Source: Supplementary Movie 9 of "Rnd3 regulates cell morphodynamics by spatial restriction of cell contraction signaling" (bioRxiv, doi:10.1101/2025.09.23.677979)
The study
The authors use cultured human A431 cells, which are highly motile, to study how Rho-family GTPases signal to one another and how this relates to changes in cell shape. They combine rapid perturbations, knockdown of the Rho-family protein Rnd3 by siRNA, and live activity sensors.

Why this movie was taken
It is the control for a matching movie of an Rnd3 knockdown cell. One control cell on fibronectin-coated glass is filmed by TIRF microscopy, which shows only the zone next to the glass, where the cell attaches. Green is the Rho activity sensor (delCMV-mCherry-2xRBD), which binds active Rho and moves from the cytosol to the plasma membrane, so it brightens locally where Rho is active. Magenta is a volume marker (delCMV-mCitrine), a fluorescent protein that does not report Rho activity and shows the cell's outline and local volume. Colours are as labelled in the frames. Single panel, one frame every 10 s, 00:00 to 29:50 min:s. Scale bar 10 µm.

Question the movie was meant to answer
Where and when does the Rho sensor signal change in a control cell, and how does this relate to movements of the cell edge?

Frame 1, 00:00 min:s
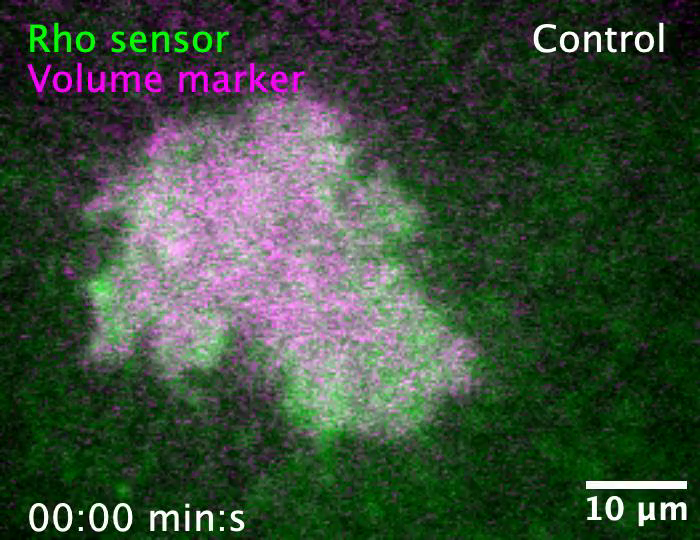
This A431 cell is adhering to fibronectin, probably through integrins, and TIRF shows only its underside, where adhesion, protrusion and contraction meet. In motile cells, Rac-driven actin assembly generally pushes the edge outward, while GTP-loaded Rho acts through formins to build actin and through ROCK to activate myosin II, which pulls the edge back. Rho activity can therefore accompany either movement, and its timing against edge motion is what this movie tests. Rnd3, still present in this control, is known from other work to antagonise Rho signalling, partly through p190RhoGAP and ROCK1, so this cell provides the baseline for the knockdown.

The cell is already spread, nearly 40 µm across at its widest, with an irregular margin of broad lobes separated by indentations, which suggests that different edge sectors behave independently. The volume marker dominates the central contact area, whereas the Rho sensor is relatively stronger in several marginal lobes and in one small spot at the edge. Because the volume marker does not rise equally there, local thickness or closeness to the glass is an unlikely sole cause, and modestly raised Rho activity is plausible, although the signal is noisy. One frame cannot show which lobes are advancing or retracting.

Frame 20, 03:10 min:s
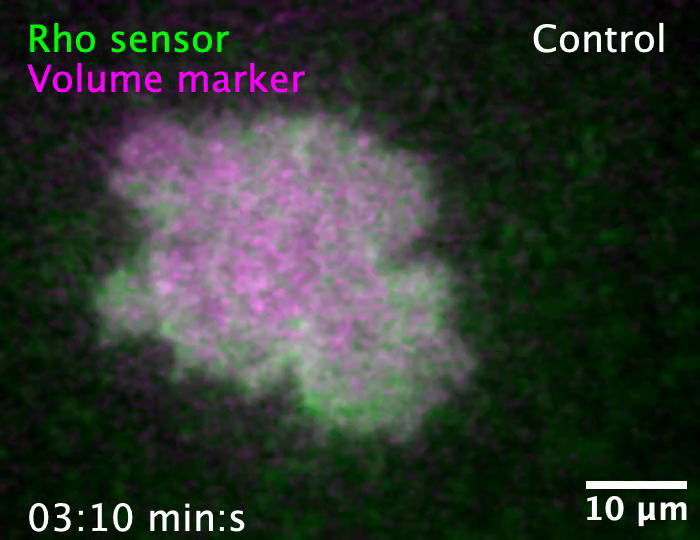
The cell is remodelling its edge sector by sector, and Rho activation comes in local pulses lasting tens of seconds rather than as one cell-wide change. In the small lateral lobe the Rho sensor is high early, fades by about 01:40, flares near 02:10 and drops again by 02:40, with little net movement. On the lower lobe the signal strengthens beside the notch at 01:00, concentrates at the lobe's margin by 01:40, then weakens to a thin rim as that flank draws in by about 1.5 µm. This fits Rho driving actomyosin contraction there.

The opposite side advances despite pulses of its own. Rho flares on the upper-right shoulder at 00:40, and Rho-poor membrane then pushes out there by nearly 6 µm. The flank below advances about 2.5 µm overall, with one strong pulse at 02:00, so a single pulse need not end protrusion. The lower notch largely fills, and the upper-left lobe is notably rich in volume marker, so these advances probably rely on Rac-driven actin assembly.

A central spot seen from 00:20 to 02:40 also brightens somewhat in the volume marker, so a vesicle or local membrane structure is as plausible as focal Rho activation.

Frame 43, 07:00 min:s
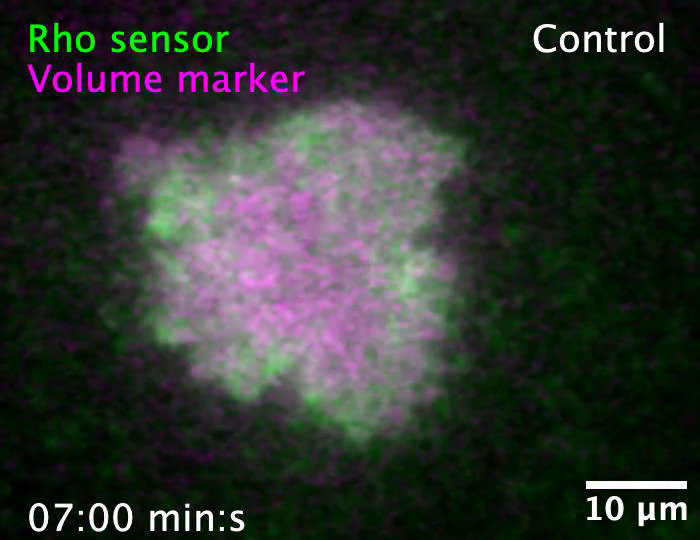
The cell is now converting protrusions into retractions, and Rho activity rises where the edge gives way. In the small lateral lobe, the Rho sensor peaks at the tip near 03:50. The lobe then narrows, becomes a Rho-enriched spike by 05:40, and has almost gone by 07:00, a withdrawal of about 6 µm. A Rho rise before and during collapse fits ROCK-driven myosin contraction, though detachment of the lobe from the glass could also remove it from the TIRF zone.

The volume-rich upper-left lobe advances until about 05:00, without clear Rho enrichment. Rho then builds at its flank and base from about 05:40, strongly by 07:00, as the lobe shrinks to a faint remnant, so this sector probably switches from Rac-driven protrusion to contraction.

Beside the lower notch, Rho flares at 04:30, fades, and flares again at 06:20 with little net edge movement, so a pulse does not always produce retraction. The upper-right edge meanwhile advances several micrometres with little sustained Rho signal.

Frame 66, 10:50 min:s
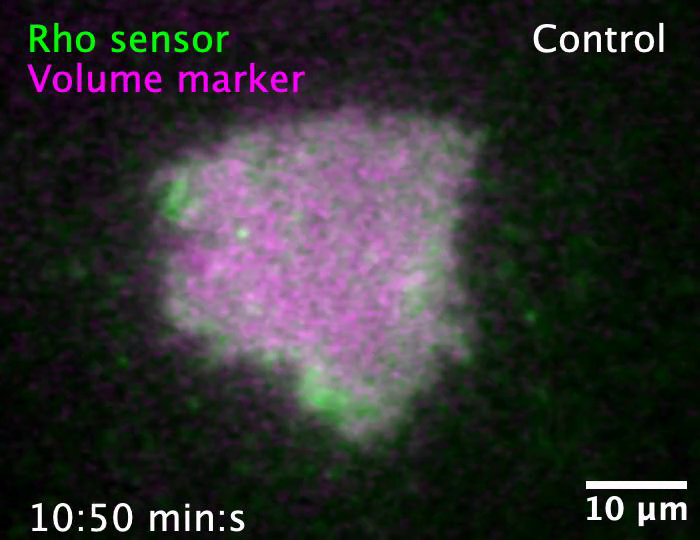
The cell is clearing lobes from its left and lower-left margin, and Rho activity keeps recurring where that edge yields. At the base of the withdrawn upper-left lobe, the Rho sensor dips at 07:40, flares at 08:20, narrows to the margin by 09:00, is nearly gone at 10:10 and returns at 10:50. The edge there and just below ends up 1-2 µm further in. Repeated firing at one site suggests a local activation-inhibition cycle, in which Rho is switched on and then shut off, perhaps by GAPs or by myosin feedback.

The lobe beside the lower notch dims at about 07:20, regains Rho signal from 08:20 and then withdraws about 3 µm by 10:20. Rho stays raised throughout that movement and drops as it ends, which fits contraction acting while the pulse lasts. The earlier pulses there produced little movement, so adhesions may have held the lobe until now. The neighbouring bottom lobe lights up along its newly exposed flank at 10:50, while its tip has barely moved.

The right side fills its indentation and advances about 2 µm, mostly after 09:00. Rho flares just inside this margin at 08:40 to 08:50 while the edge is still, then falls as the edge moves out. The cell is beginning to look polarised.

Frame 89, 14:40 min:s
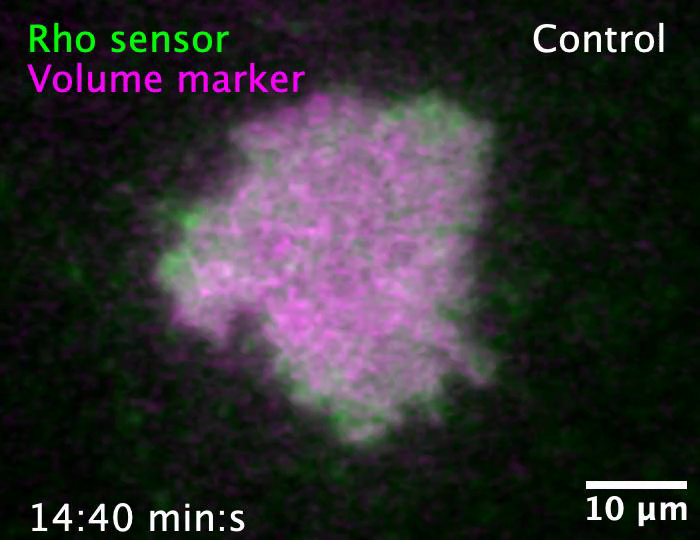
The cell is carving its left margin into a narrow lobe, and local Rho activation comes before or with both nearby retractions. The Rho sensor flares along the lower-left edge at 11:00 to 11:50, then fades there as a notch several micrometres deep opens by 12:40, a sequence consistent with ROCK-myosin contraction following the pulse. Above it, the upper-left edge becomes Rho-rich from about 12:00, pulls in by 6-7 µm, mostly between 12:50 and 13:40, and is back near the cell's average Rho level when it stops. This is the clearest pulse-and-retraction sequence so far. Rho is strongest on the lobe left between the two indentations at 13:20 to 14:00 and weakens by 14:40, but the lobe's tip barely moves, perhaps because adhesions hold it.

The bottom lobe also fires repeatedly without withdrawing, so Rho activity alone does not dictate retraction. Rho also rises along the right margin from about 12:10 to 13:40 while that edge is nearly still, then falls before it moves slightly outward. The top edge advances by about 2 µm, volume-rich on its left but mildly Rho-enriched at its right corner. The emerging polarity is therefore a bias, with Rho pulses still possible on the advancing side.

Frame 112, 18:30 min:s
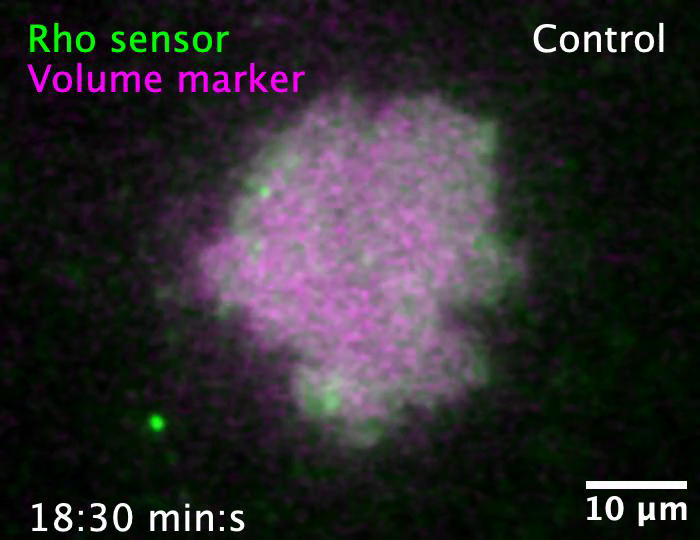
The cell is dismantling the narrow left lobe that had held its position, with Rho activation again leading retraction by a minute or more. The Rho sensor strengthens at the tip at 15:20 to 16:00 and stays raised to about 17:10 while the tip stays nearly in place. The signal then drops as the lobe withdraws about 3 µm by 18:00 and a little further by 18:30, when its stub is volume-rich and without marked Rho signal. This fits contraction building against adhesions that finally release, though adhesions and myosin are not imaged. At the upper-left corner, Rho flares at 16:00 and the corner then draws in slightly and rounds off.

The right margin behaves differently. From about 15:00 it bulges outward by roughly 4 µm without a rise in the Rho sensor itself. The sensor gains on the volume marker there only late, as the bulge thins, so this protrusion is probably Rac-driven. A Rho pulse at 17:00 to 17:20 marks the margin just above, which barely moves. A notch opens below the bulge after 17:50, also without a strong preceding Rho peak. The bottom lobe's flank fires again from 17:50. Compact spots appearing inside the cell may be vesicles, since the first is bright in both markers.

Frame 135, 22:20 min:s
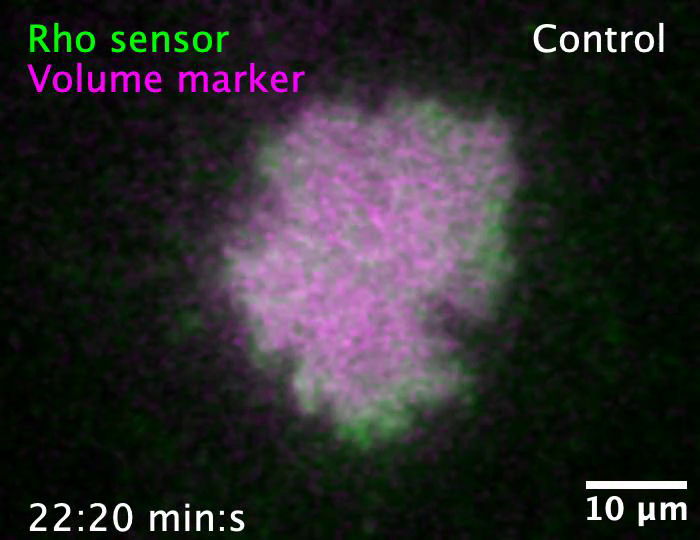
The cell keeps rearranging its edge locally, and its left side continues to give way. A mildly Rho-enriched rim marks the upper-left edge as it starts inward. The edge moves about 2 µm, complete by about 19:40, when Rho there is back at or below the cell's average. Just above, the corner pushes out a thin, volume-rich lobe to about 20:20, probably Rac-driven. It soon withdraws partly, but mild Rho enrichment is clear there only by 21:40, so here Rho accompanies or follows retraction rather than leading it. The left stub creeps in about another 2 µm, with only weak Rho signal.

On the right, the recent bulge stops advancing and becomes Rho-rich from about 19:00, peaking near 20:40. It draws in by nearly 2 µm by 21:40 as Rho falls again, suggesting that Rho activation can follow protrusion and help to end it. The notch below deepens by about 2 µm to 19:20 with little Rho. The margin above advances about 2 µm, mostly after 20:20, while its Rho signal is relatively low, and Rho rises there by 22:20 once it has moved out.

Rho at the bottom lobe shifts from flank to tip and stays high there from about 20:30, but the tip hardly moves. Strong adhesion or weak myosin coupling could explain this.

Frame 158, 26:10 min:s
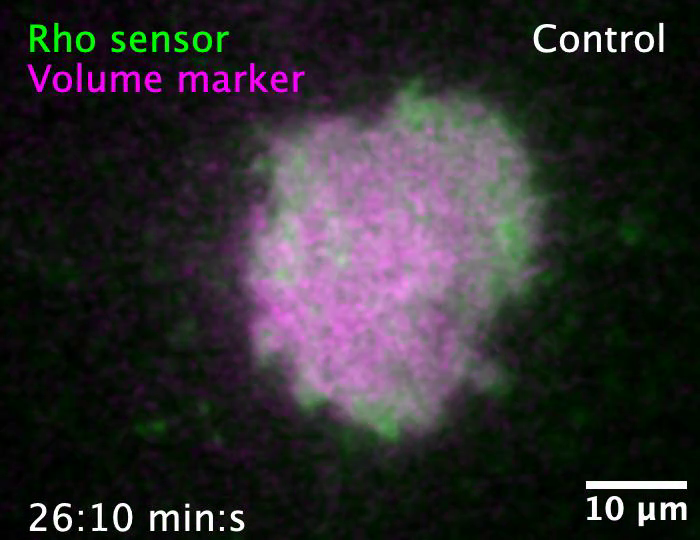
The cell is rounding out its contact area: it fills indentations on both flanks while Rho keeps pulsing locally. The left stub, with only a small Rho focus at its tip at 23:00, draws in about 2 µm by 23:40 and then largely stalls. The gap above it fills with volume-rich membrane. Rho rises just inside this margin at 24:50 to 25:30 without clear retraction, so it may follow protrusion there. The upper-left corner fires at 23:40 and again from 24:50, and the adjoining top edge pulls in by 1-2 µm, consistent with contraction.

On the right, the deep notch largely fills by 24:20 without strong Rho enrichment. The bulge margin above it advances about 3 µm by 25:00 while its Rho signal weakens, and Rho returns by 26:10 once the edge has paused. Higher up, Rho is raised from 23:30 to 25:00 while the edge creeps out only about 1 µm. Rho therefore tends to rise where advance slows, which fits pulses that follow protrusion and restrain it.

The bottom tip dims at 23:00, fires again at 24:20 to 24:50, and shifts by only about 1 µm. A compact spot near the right margin, seen only at 24:20, may be a vesicle.

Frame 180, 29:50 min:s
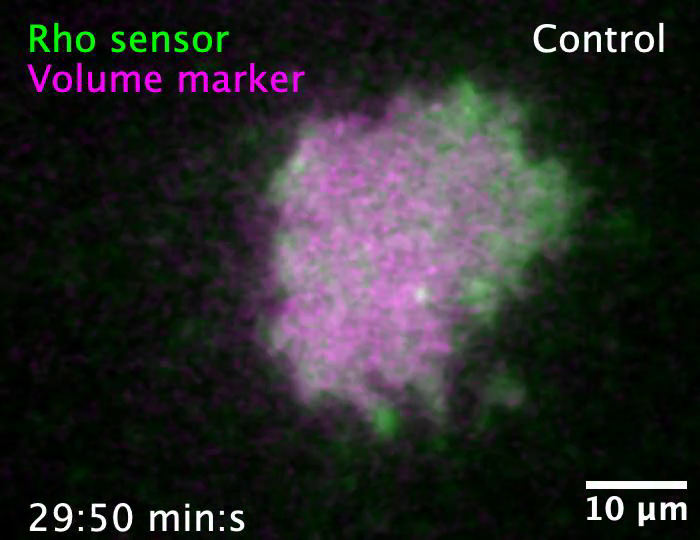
The cell is shifting its contact area toward the right: the left margin draws in about 2 µm while the right flank pushes out 3-4 µm. A notch opens on the left from 26:50 and the bulge above it withdraws by 28:40, with little preceding Rho enrichment. The upper-left corner fires briefly at 28:40.

The bottom lobe, long Rho-rich but nearly stationary, begins to yield. Rho peaks at its tip at 28:00 to 28:40, then the lobe narrows by 29:10. Its flanks pull back by 1-3 µm while the tip moves less than 1 µm, leaving a Rho-rich remnant. This fits contraction eventually overcoming adhesion, perhaps with the tip still anchored. A thin lower-right lobe extends, then becomes almost isolated as its connection leaves the TIRF zone.

On the right, Rho is weakest near 27:00, when the flank is advancing fastest. It returns from 28:00 and is strongest at 29:00 to 29:50, after most of the advance is over, with another focus at the top edge by 29:50. Rho here thus builds as protrusion slows, as if contraction follows it; in this cell type Rho is reported to be enriched in retraction and depleted in protrusion [PMC10724141]. Even so, some retractions in this cell show little Rho and some pulses produce no movement, so the outcome probably also depends on local adhesion and competing Rac-driven actin assembly.

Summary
This A431 cell moves by remodelling its fibronectin-attached underside sector by sector. In motile cells, Rac-driven actin assembly generally pushes the edge outward, while active Rho drives formins and ROCK-myosin contraction; only Rho was reported here. Rho activity came in local pulses lasting tens of seconds to a few minutes, essentially all within 5 µm of the margin. From 03:50 to 07:00 a small left lobe became Rho-rich and collapsed, and the volume-rich upper-left lobe advanced, gained Rho at its base and shrank. Further retractions from 08:20 to 20:20 cleared the left side, including a 6-7 µm withdrawal of the upper-left edge with a Rho pulse at 12:00 to 13:40. The left lobe held until about 17:30, after its Rho pulse faded. The right side pulsed throughout, mostly when its edge was slowing, still or drawing back. The bottom lobe fired repeatedly and yielded, mainly at its flanks, only at 28:40 to 29:50. Overall, the left margin withdrew about 15-17 µm and the upper and middle right margin advanced 10-17 µm. The contact area shifted rightward by about 12 µm and shrank by about 15%.

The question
Largely answered for this cell. The Rho sensor rises in brief, recurrent pulses at the cell margin and stays nearly flat in the centre. On the left, the clearest pulses precede or accompany withdrawal: the left lobe (03:50 to 07:00), the lobe beside the lower notch (08:20 to 10:20), the upper-left edge (12:00 to 13:40) and the later left lobe (15:20 to 18:00). On the advancing right side, Rho relative to volume falls as the edge moves out and rises as it pauses or draws in (correlation with edge velocity about -0.3), as at 19:00 to 21:40 and 26:50 to 29:50. This agrees with earlier A431 work, in which Rho was enriched in retraction and depleted in protrusion [PMC10724141]. The link is loose: over the whole edge the correlation is only about -0.15 with Rho leading by about 40 s, partly because the volume marker also changes. The bottom lobe fired for many minutes while nearly still, and the left notch at 26:50 opened with little Rho. One cell cannot establish typical timing or cause, and an offset of about 0.3 µm between the channels makes the thinnest rims least secure.

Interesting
First, Rho fired repeatedly at the same sites, for example the upper-left base at 08:20 and 10:50. This could reflect an excitable circuit like the GEF-H1 and myosin feedback loop described in U2OS cells [PMC7710677]. Confidence is moderate for recurrence, low for mechanism. Deplete Arhgef11 and Arhgef12, which link Rac to Rho in A431 cells [PMC10724141], or GEF-H1, and block myosin, then compare pulse intervals.

Second, pulses stayed at the periphery. Signal fluctuations more than 8 µm inside were about a third of those at the edge, and were about 1.5 times larger in the matching Rnd3 knockdown cell. Rnd3 might therefore confine Rho to the margin. Confidence is high for the peripheral pattern here, low for the comparison of one cell with one cell. Measure central pulses in many control, knockdown and Rnd3-rescued cells.

Third, on the right side Rho rose after protrusion slowed. Rho might be switched on by preceding Rac activity and then end protrusion, rather than drive it through formins. Confidence is moderate for the order, low for its cause. Image Rac and Rho sensors together, and compare ROCK with formin inhibition. The bottom lobe, which pulsed without withdrawing, calls for imaging paxillin and myosin with the Rho sensor to test whether adhesion sets when contraction becomes movement.

